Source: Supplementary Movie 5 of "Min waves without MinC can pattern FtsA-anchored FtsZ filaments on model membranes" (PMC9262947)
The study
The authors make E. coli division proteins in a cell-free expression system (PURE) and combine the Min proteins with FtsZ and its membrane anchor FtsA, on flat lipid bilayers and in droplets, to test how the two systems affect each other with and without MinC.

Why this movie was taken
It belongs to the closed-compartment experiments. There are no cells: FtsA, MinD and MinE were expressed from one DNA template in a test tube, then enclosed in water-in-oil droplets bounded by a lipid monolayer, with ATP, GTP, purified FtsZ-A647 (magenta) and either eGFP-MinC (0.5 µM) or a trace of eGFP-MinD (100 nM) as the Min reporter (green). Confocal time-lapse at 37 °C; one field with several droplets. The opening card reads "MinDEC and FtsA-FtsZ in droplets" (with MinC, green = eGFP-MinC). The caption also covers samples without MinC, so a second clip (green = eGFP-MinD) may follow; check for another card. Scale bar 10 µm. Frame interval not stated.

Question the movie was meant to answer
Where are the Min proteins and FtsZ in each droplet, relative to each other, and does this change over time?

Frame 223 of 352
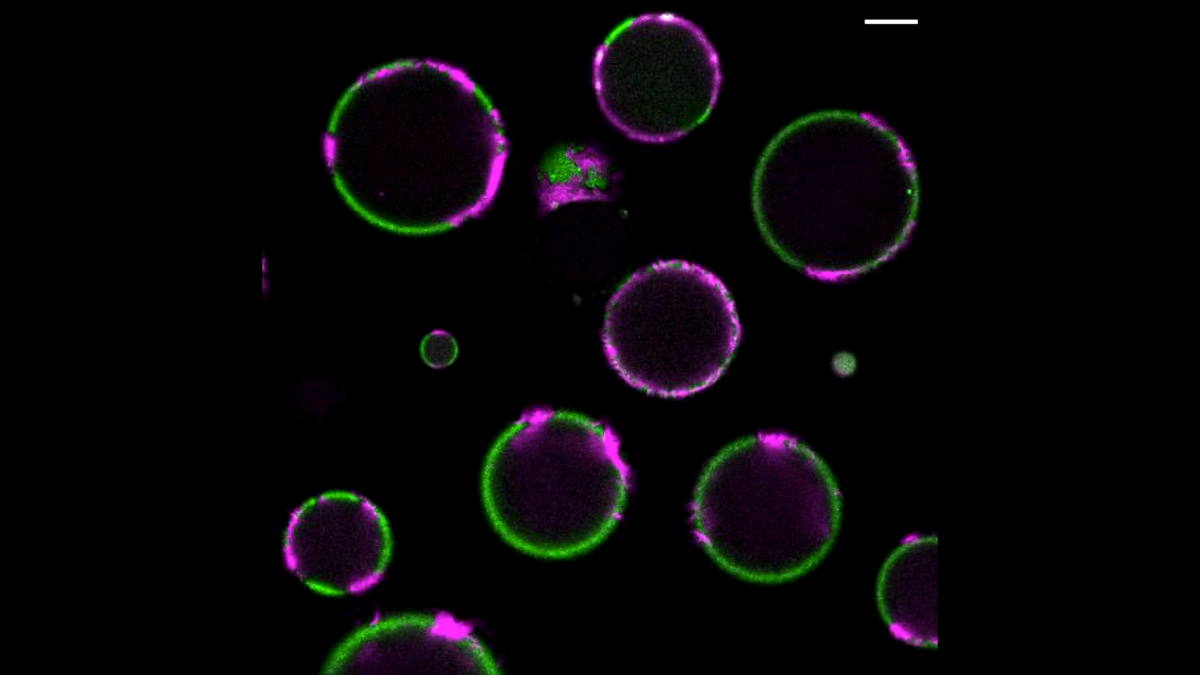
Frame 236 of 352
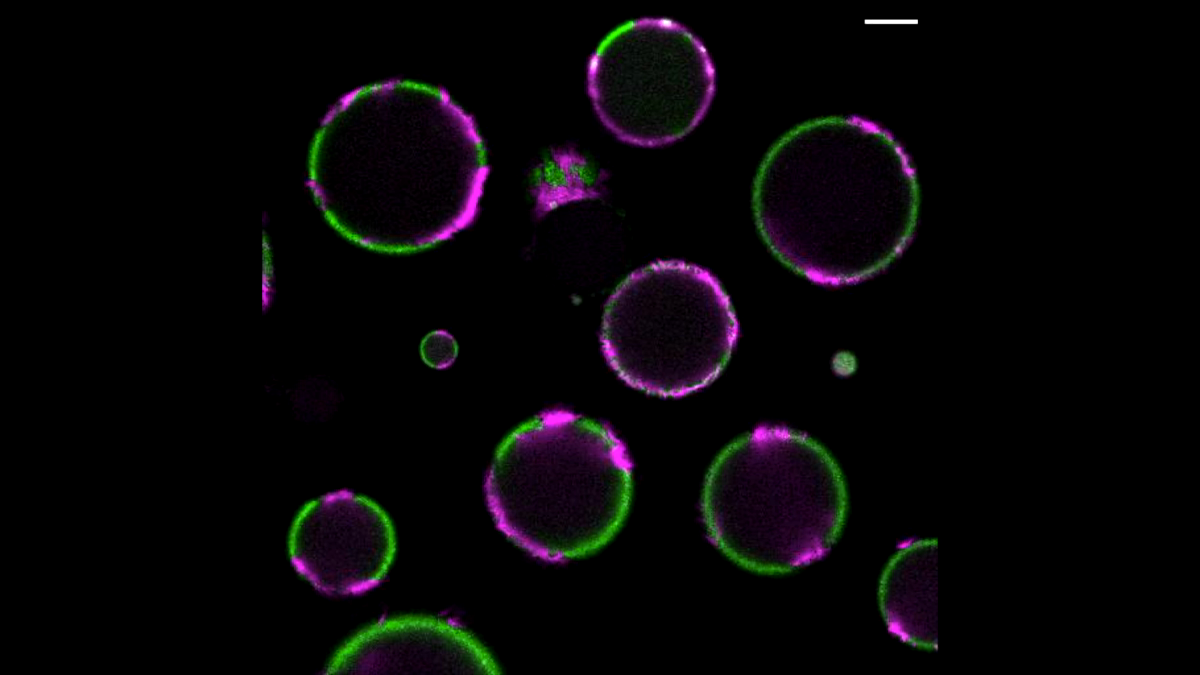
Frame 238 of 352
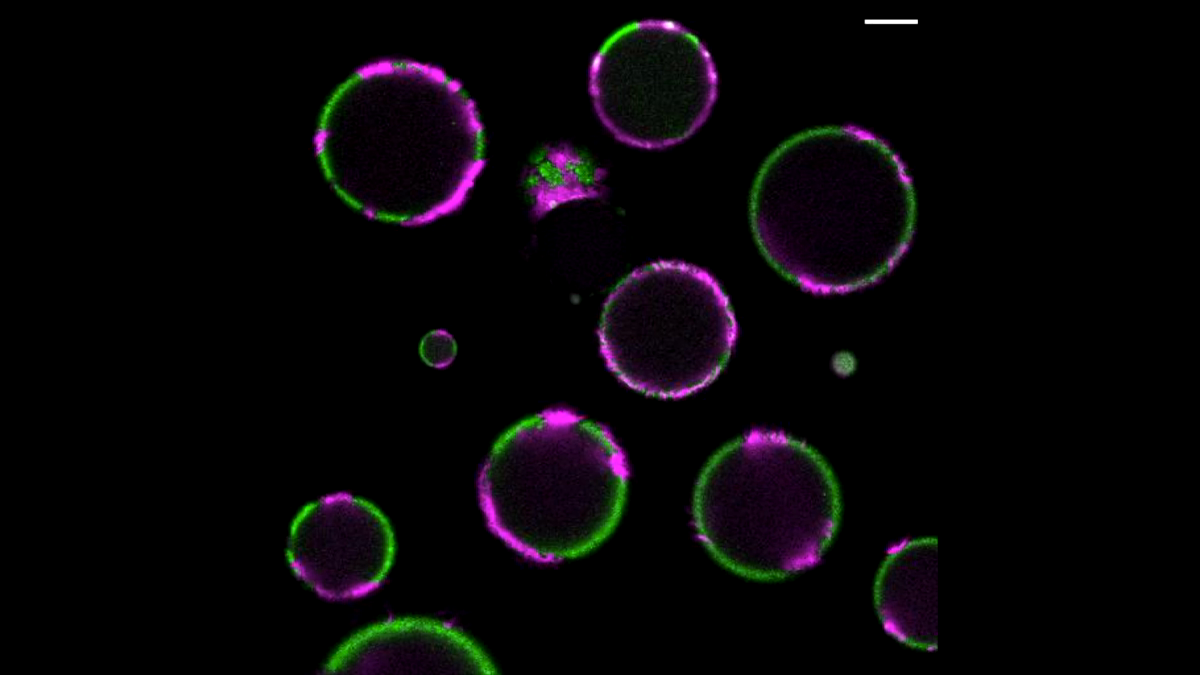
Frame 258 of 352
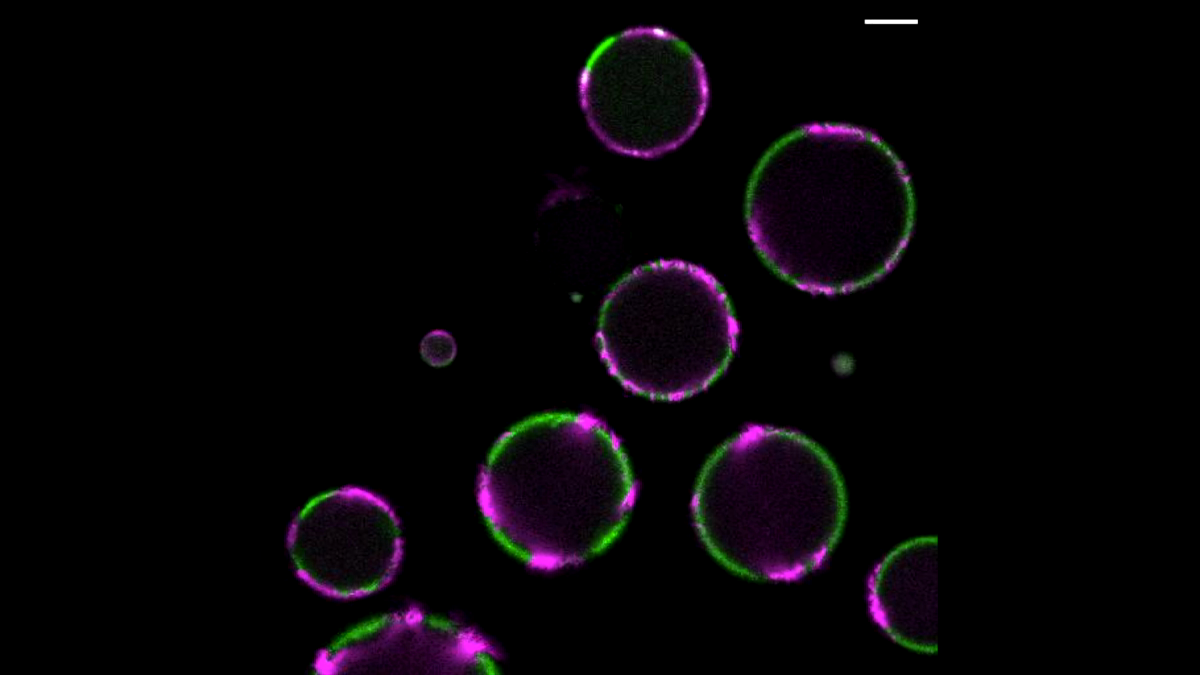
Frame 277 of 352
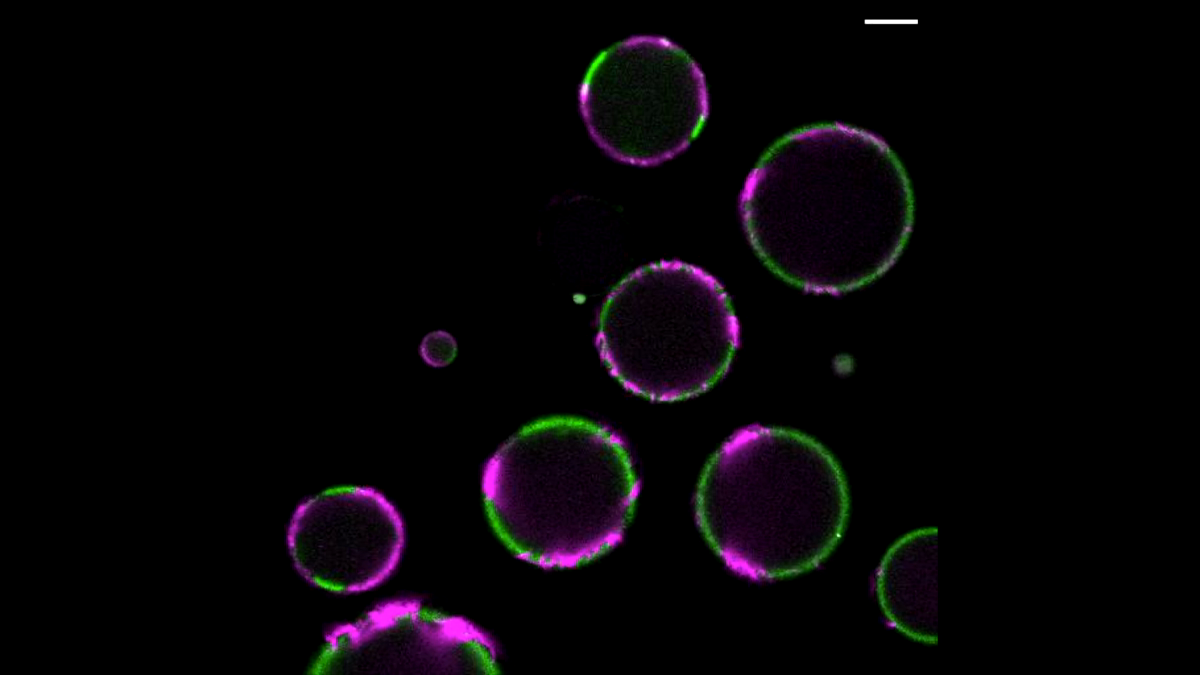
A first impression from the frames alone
A similar FtsZ/MinD layout returns after about 85 frames, suggesting a slow quasi-periodic cycle without MinC. Seen: at 231-236 FtsZ sits at the top and upper right, MinD is dense at the lower right, and FtsZ is just appearing on the lower-left flank. By 261-301 the top and lower left are largely MinD. By 318-321 the earlier layout is back: FtsZ at top and upper right, new FtsZ at lower left, MinD at lower right. Individual sites also alternate: the top goes FtsZ, MinD, FtsZ, and the lower right goes MinD, FtsZ, MinD, FtsZ. The notes describe two near-inversions but not this recurrence. Inference: MinDE alone may drive a slow oscillation with spatial memory, perhaps carried by FtsZ patches that survive each sweep. The second pass diverges, because the lower right fills with FtsZ by 331 but not at the matching earlier stage, so it is not a strict limit cycle.

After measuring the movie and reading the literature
One-off FtsZ/MinD look-alike, not a proven cycle
In one MinC-free droplet the FtsZ and MinD pattern briefly looks as it did earlier, but the match is modest, does not keep repeating, is no better than chance, and is made largely by different FtsZ patches that have moved or newly formed.

In droplets holding FtsA, FtsZ, MinD and MinE but no MinC, FtsZ and MinD occupy complementary stretches of the rim. The first reader saw one droplet return to an earlier layout after about 85 frames and suggested a slow cycle with spatial memory.

The tests a cycle needs came out against it or cannot be run. The clip has only 61 distinct images, so the interval is about 40 acquisitions: one return, with no room for two more. In rim kymographs refitted image by image, mean similarity falls to -0.24 and recovers only to 0.17. Half of all other rotations of the pattern do as well, and red-noise surrogates give p = 0.06 before allowing for selection. A real circling droplet in Movie 6 returns to 0.93, and a loop built from this droplet's own data, wobbled and noisy, still gives 0.39 or more, so the measurement can find cycles.

The pictures do look alike. At 232-236 and 318-320 FtsZ sits at top and upper right, new FtsZ at lower left and MinD at lower right; the pairs correlate at 0.42-0.46. But the match is gone by starts near 245. Tracking shows different actors: the top FtsZ at 318 descends from the earlier lower-left patch, and the lower-left arc is new. The upper-right patch is ambiguous, since a faint strand may link old and new; this is the one point in favour of memory. The average maps of the two halves are uncorrelated. The slice also moved about 4 um, if the droplet is a sphere, and a single plane cannot say how much that matters.

Slow alternation is not excluded elsewhere. Of 5 MinC-free droplets tested, 1, the small droplet at lower left, passes both nulls (0.38 at lag 33; red-noise p < 1/300; rotation 1.1%, about 5.5% corrected). The other 4 do not.

The paper already reports antiphase, migrating patches and multiple sites, and Fig. 4c plots similarly irregular MinC-free kymographs; Figs S6-S8 add only droplet stills. It does not analyse this recurrence. Mode switching of Min is known in liposomes and droplets.

Two movie cautions: Movie 6 shows one left droplet under both cards, and Movie 7's MinC droplet is looped. Neither is used as evidence.

Conclusion: a visible but chance-level resemblance within ordinary migrating patterns. The cycle and memory are not supported; their causes are untested.

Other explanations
1. Genuine slow, irregular Min alternation (about 0.15 in this droplet). For: a lag-39 peak, alternating sites, and a lag-33 peak in 1 of 5 MinC-free droplets. Against: at most 1.6 cycles, no third return, different lags in upper and lower rim.
2. Optical-section drift (contributory about 0.5; sole cause about 0.05). For: radius growth in several droplets, centre jump near 279. Against: FtsZ fills the lower right at 325-331 at near-constant radius. One plane cannot settle it.
3. Spatial memory carried by surviving FtsZ patches (about 0.05-0.1). For: possible faint strand at upper right, 1 of 3 sites. Against: top and lower-left arcs are different patches; half-to-half map r -0.04.
4. Looped frames: rejected here. Duplicates are adjacent only, and the smallest long-lag image difference is 17.1 against 5.65 for neighbours. The same test does catch a loop in Movie 7 (differences of 0.05-0.12).

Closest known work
Nearest: PMC9262947 itself (opened): same system, migrating antiphase domains, circling, irregular MinC-free kymographs, bilayer standing waves. Left as new: only the measured, chance-level resemblance in one droplet and a tentative recurrence in its neighbour.
PMC6823393 (passages opened): cell-free Min in liposomes, with pulsing, pole-to-pole, circling and switching to uncategorised modes; bilayer FtsA-FtsZ waves without MinC. Differs: no joint droplet pattern.
PMC9177070 (passages opened): Min waves in lipid droplets, travelling 93 s and standing 54 s, with mode transitions. Differs: no FtsZ or FtsA.
PMC6158289, PMC5217063, PMC9569390 (abstracts only, from search): MinDE positioning of membrane proteins; Min modes in chambers; FtsA-FtsZ-MinCDE in vesicles.

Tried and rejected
A check kymographs used wrong coordinates; a check replaces them. A check failed with a syntax error. Movie 6 left under the MinDE card was mis-tracked in a check and is a repeat clip anyway; a check's test of that was superseded by a check. The Movie 7 MinC droplet's r 0.77 at lag 30 is void: a check finds nearly identical frames at long lag, so the clip is looped. The rotation null does not flag a rotating pattern (circling droplet, 19%), so it is read together with red-noise surrogates, cross-droplet pairs and a synthetic loop. The red-noise smoothing was chosen by hand. 'centre', 'top' and 'upright' droplets got lag curves but no null test. Movies 1-4 (flat bilayers) were not opened. 3 tool calls were left unused.

